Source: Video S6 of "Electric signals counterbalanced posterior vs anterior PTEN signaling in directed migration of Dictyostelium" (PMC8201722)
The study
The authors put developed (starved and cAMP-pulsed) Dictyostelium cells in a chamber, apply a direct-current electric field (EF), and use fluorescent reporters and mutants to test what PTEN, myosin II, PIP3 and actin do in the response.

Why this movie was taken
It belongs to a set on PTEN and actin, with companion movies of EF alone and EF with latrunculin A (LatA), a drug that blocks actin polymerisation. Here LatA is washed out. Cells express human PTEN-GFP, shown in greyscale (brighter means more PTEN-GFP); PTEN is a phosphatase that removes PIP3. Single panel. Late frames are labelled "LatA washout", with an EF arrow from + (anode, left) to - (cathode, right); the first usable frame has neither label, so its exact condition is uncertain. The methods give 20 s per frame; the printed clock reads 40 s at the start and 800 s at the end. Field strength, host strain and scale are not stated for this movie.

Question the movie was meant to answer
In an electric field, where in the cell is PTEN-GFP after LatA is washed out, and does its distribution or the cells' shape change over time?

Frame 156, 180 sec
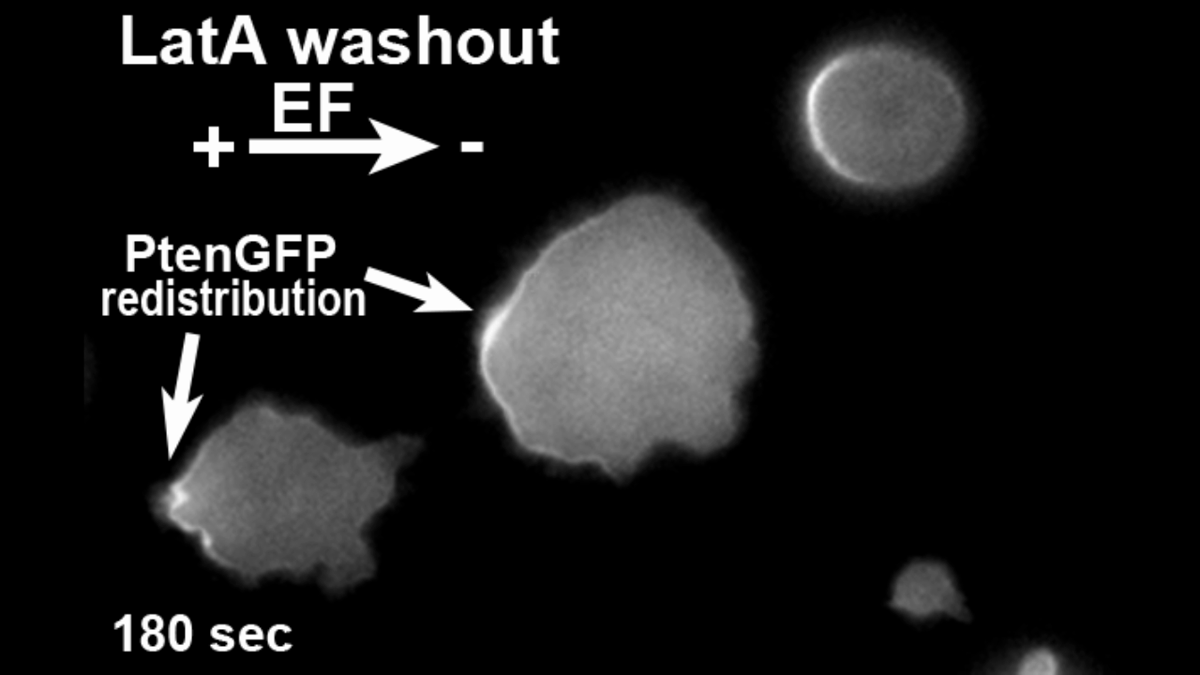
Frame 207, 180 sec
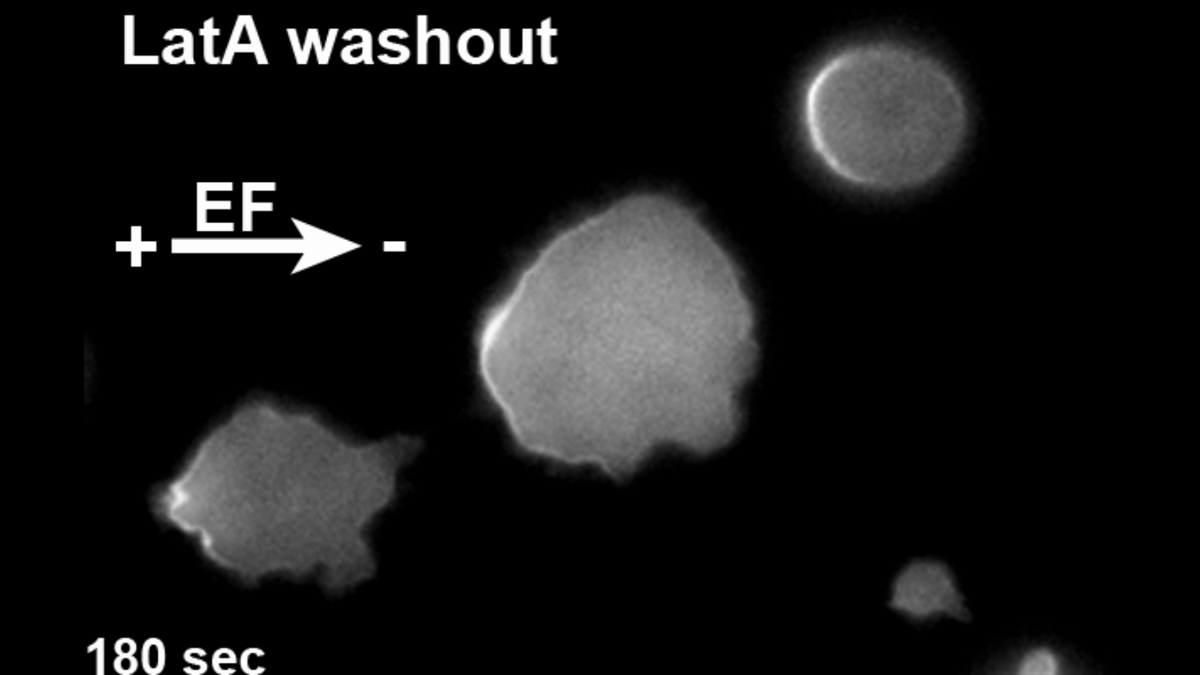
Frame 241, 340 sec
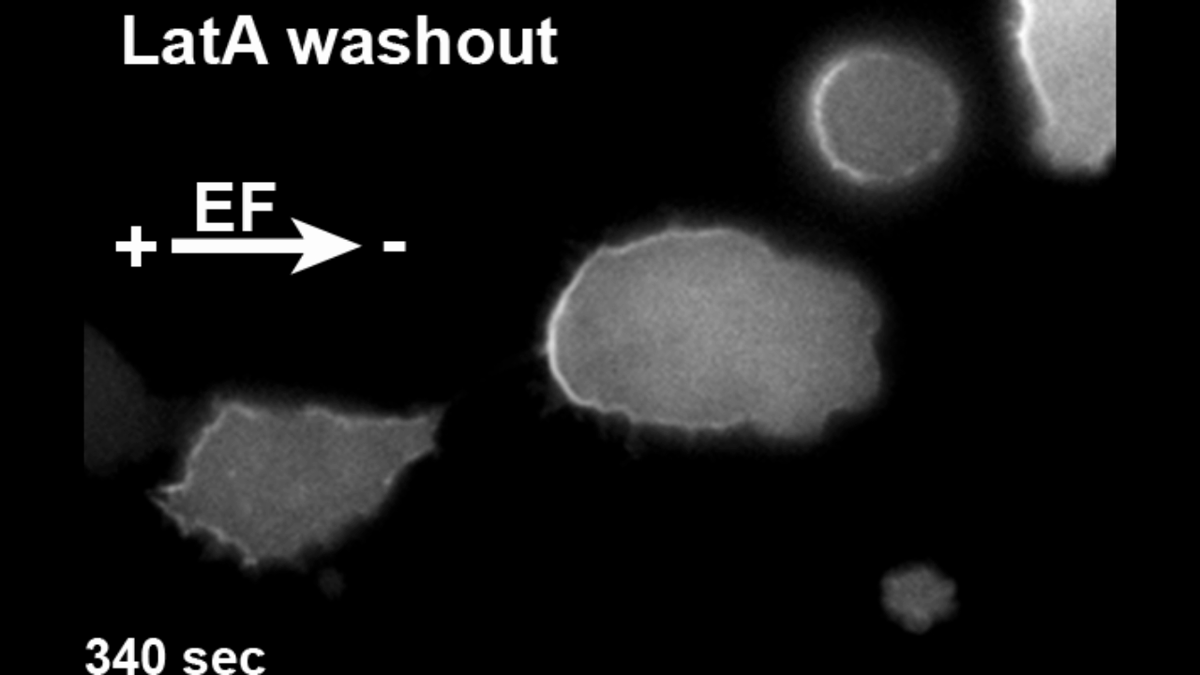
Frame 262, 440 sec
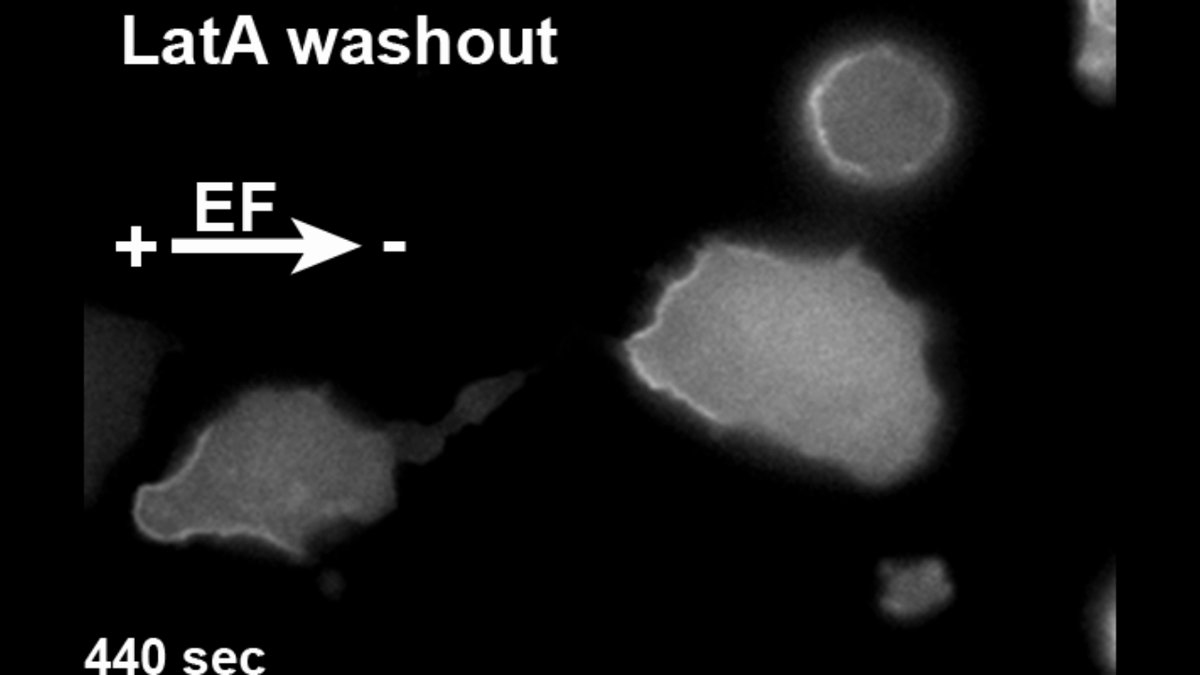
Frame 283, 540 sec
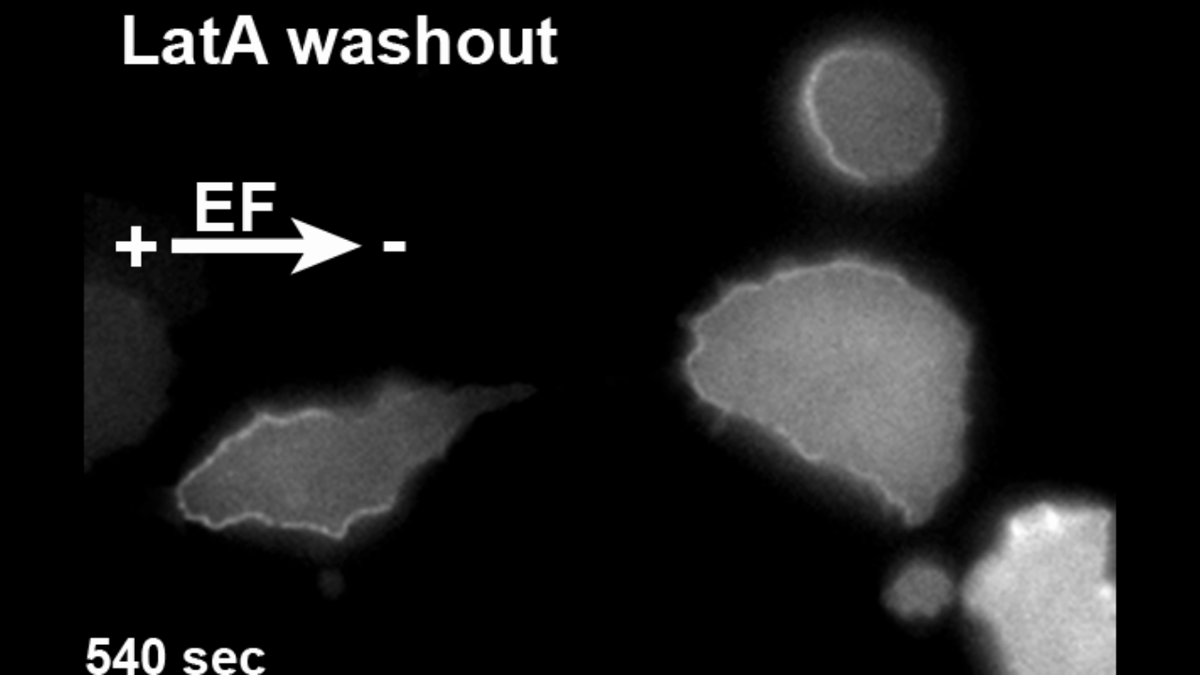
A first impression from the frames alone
A round, non-migrating cell holds an anode-facing PTEN-GFP crescent for about ten minutes. Frames: from 180 to 800 s the crescent stays on the anode side while the cell neither crawls nor makes a clear front. Inference: direction sensing and PTEN asymmetry are separable from protrusion and traction. The cell may have recovered enough cortical actin to hold PTEN but not to crawl, or it may be poorly attached or in mitosis. Reports of PTEN crescents circulating in latrunculin-treated cells make a fixed orientation notable. It is a single cell.

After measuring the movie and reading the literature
One round, still cell keeps anode-facing PTEN
In one of one measurable round, non-crawling amoeba filmed after an actin-blocking drug was washed out in an electric field, the enzyme PTEN stayed brighter on the positive-electrode side for over ten minutes; whether the field held it there was not tested.

The deciding tests do not exist in this dataset: no field reversal, field-off period, z-stack, actin or PIP3 marker, or second PTEN washout movie. What follows is one cell.

Seen: one cell stays round while its two neighbours re-form fronts and crawl. Its PTEN-GFP rim begins almost even (ratio 1.14), is mildly anode-biased at 60-140 s, peaks at 2.5 at 180-200 s, and remains anode-facing at 30 of 30 measured time points to 800 s. The outline stays near-circular without a pseudopod, and the small drift follows a nearby fragment, not the crawling neighbour. Asymmetric PTEN thus persisted here without visible crawling, and was the highest of the measured cells at 12 of 13 sampled times.

Several measurements cut against a simple story. The round cell was biased before its neighbours (1.4-1.5 against 0.9-1.1 at 100-140 s), so the shared rise in 3 of 3 cells at 160-180 s is not its first asymmetry, and focus seems to shift at that step. After dividing by local cytosol, later values (1.28-1.81) largely overlap the early level (1.29-1.47). The cell's two edges differed in sharpness from the start, and across all times rim ratio correlates with cytosol ratio (rho 0.52). Tilt or focus therefore contributes, but does not clearly explain the persistence: after 180 s that correlation is weak (0.23) and the normalised ratio stays above 1.

Comparisons are mixed. Under LatA, 0 of 3 round cells hold a fixed direction, though one leans to the anode. A round cell in the field-only movie has no crescent, nor does a dim, blurred round cell in Fig. 2h after washout. The behaviour cannot be generalised to round cells.

The best explanation, about 55%, is field-oriented PTEN polarity returning in a cell that failed to recover traction. Chance orientation is less likely because published field-free crescents in LatA circulate with an average period of 5.8 min, but that is a cross-study comparison. Flow and chemical cues are untested.

The paper reports the washout response as averages, crops this cell almost out of Fig. 4c,d, and already shows PHCrac crescents in LatA-rounded cells. Separation of sensing from protrusion is therefore not new. What remains is a single unreported PTEN example, worth a field-reversal experiment with LifeAct and a z-stack, and no more than that.

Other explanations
1. Tilt, focus or uneven light as the main cause of the lasting ratio; about 20%. FOR: anode edge was wider than the cathode edge from 40 s (10.9 against 4.5 px); the cathode edge later blurs to 8-15 px; cytosol is up to 1.24 times brighter on the anode side; rim ratio correlates with cytosol ratio over all times (rho 0.52, p 0.001, 35 serially correlated points); focus appears to shift at 160 s. AGAINST: no clear correlation with cytosol ratio after 180 s (rho 0.23, p 0.23) or with edge-width difference (rho 0.15); normalised ratio still 1.28-2.03 from 180 s; 3 of 3 cells changed together. A z-stack would decide; none exists.
2. Pre-existing or spontaneous PTEN asymmetry that happened to face the anode; about 15%. FOR: bias before 160 s; 1 of 3 S5 cells. AGAINST: in published LatA-treated cells crescents circulate with an average period of 5.8 min; 620 s shows none of that. That comparison is across papers and drug states.
3. Chemical cue, washout flow or neighbours; about 10%. Untested; flow direction unknown.
4. Mitosis or a dying cell: could explain rounding, not crescent direction; untestable here. No division seen in about 12 min.

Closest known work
Nearest: PMC8201722 (source, opened). Same: PTEN returns to the anode side after washout; PHCrac stays cathode-facing in LatA-rounded cells. Left as new: only that 1 PTEN-GFP cell kept the anode bias for 620 s without resuming crawling.
PMC3199247 (Gerisch 2011, passages opened). Same: PTEN crescents in LatA-treated or recovering cells without a field. Differs: no field, substrate-side TIRF, crescents that circulate with a 5.8 min average period.
PMC8942472 (searched for PTEN and latrunculin, a check: only reference-list hits; abstract seen). Same: field effect studied apart from cell motion in giant Dictyostelium. Differs: cortical waves, not this PTEN washout response.
PMC6203803 and PMC6432713 (abstracts only): PTEN-PIP3 mutual inhibition and spontaneous Ras/PIP3 symmetry breaking.
Older work on PTEN or PIP3 gradients in LatA-immobilised cells is a remembered lead; four searches did not return it.

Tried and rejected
Net migration of the round cell: rejected, its small drift matches a fragment's direction. Reversal at 280-300 s: segmentation fault from a bright neighbour. Saturation: rejected. Stable amplitude: rejected. My first draft's 'synchronous onset' as clean support: narrowed, because the round cell was biased earlier than its neighbours and dipped at a probable focus shift. 'Within a few degrees' corrected to about 16 deg. Tilt/focus test run: neither excluded nor sufficient. A check returned no output and was rerun smaller. Fragment tracking in a check was contaminated and is not used.

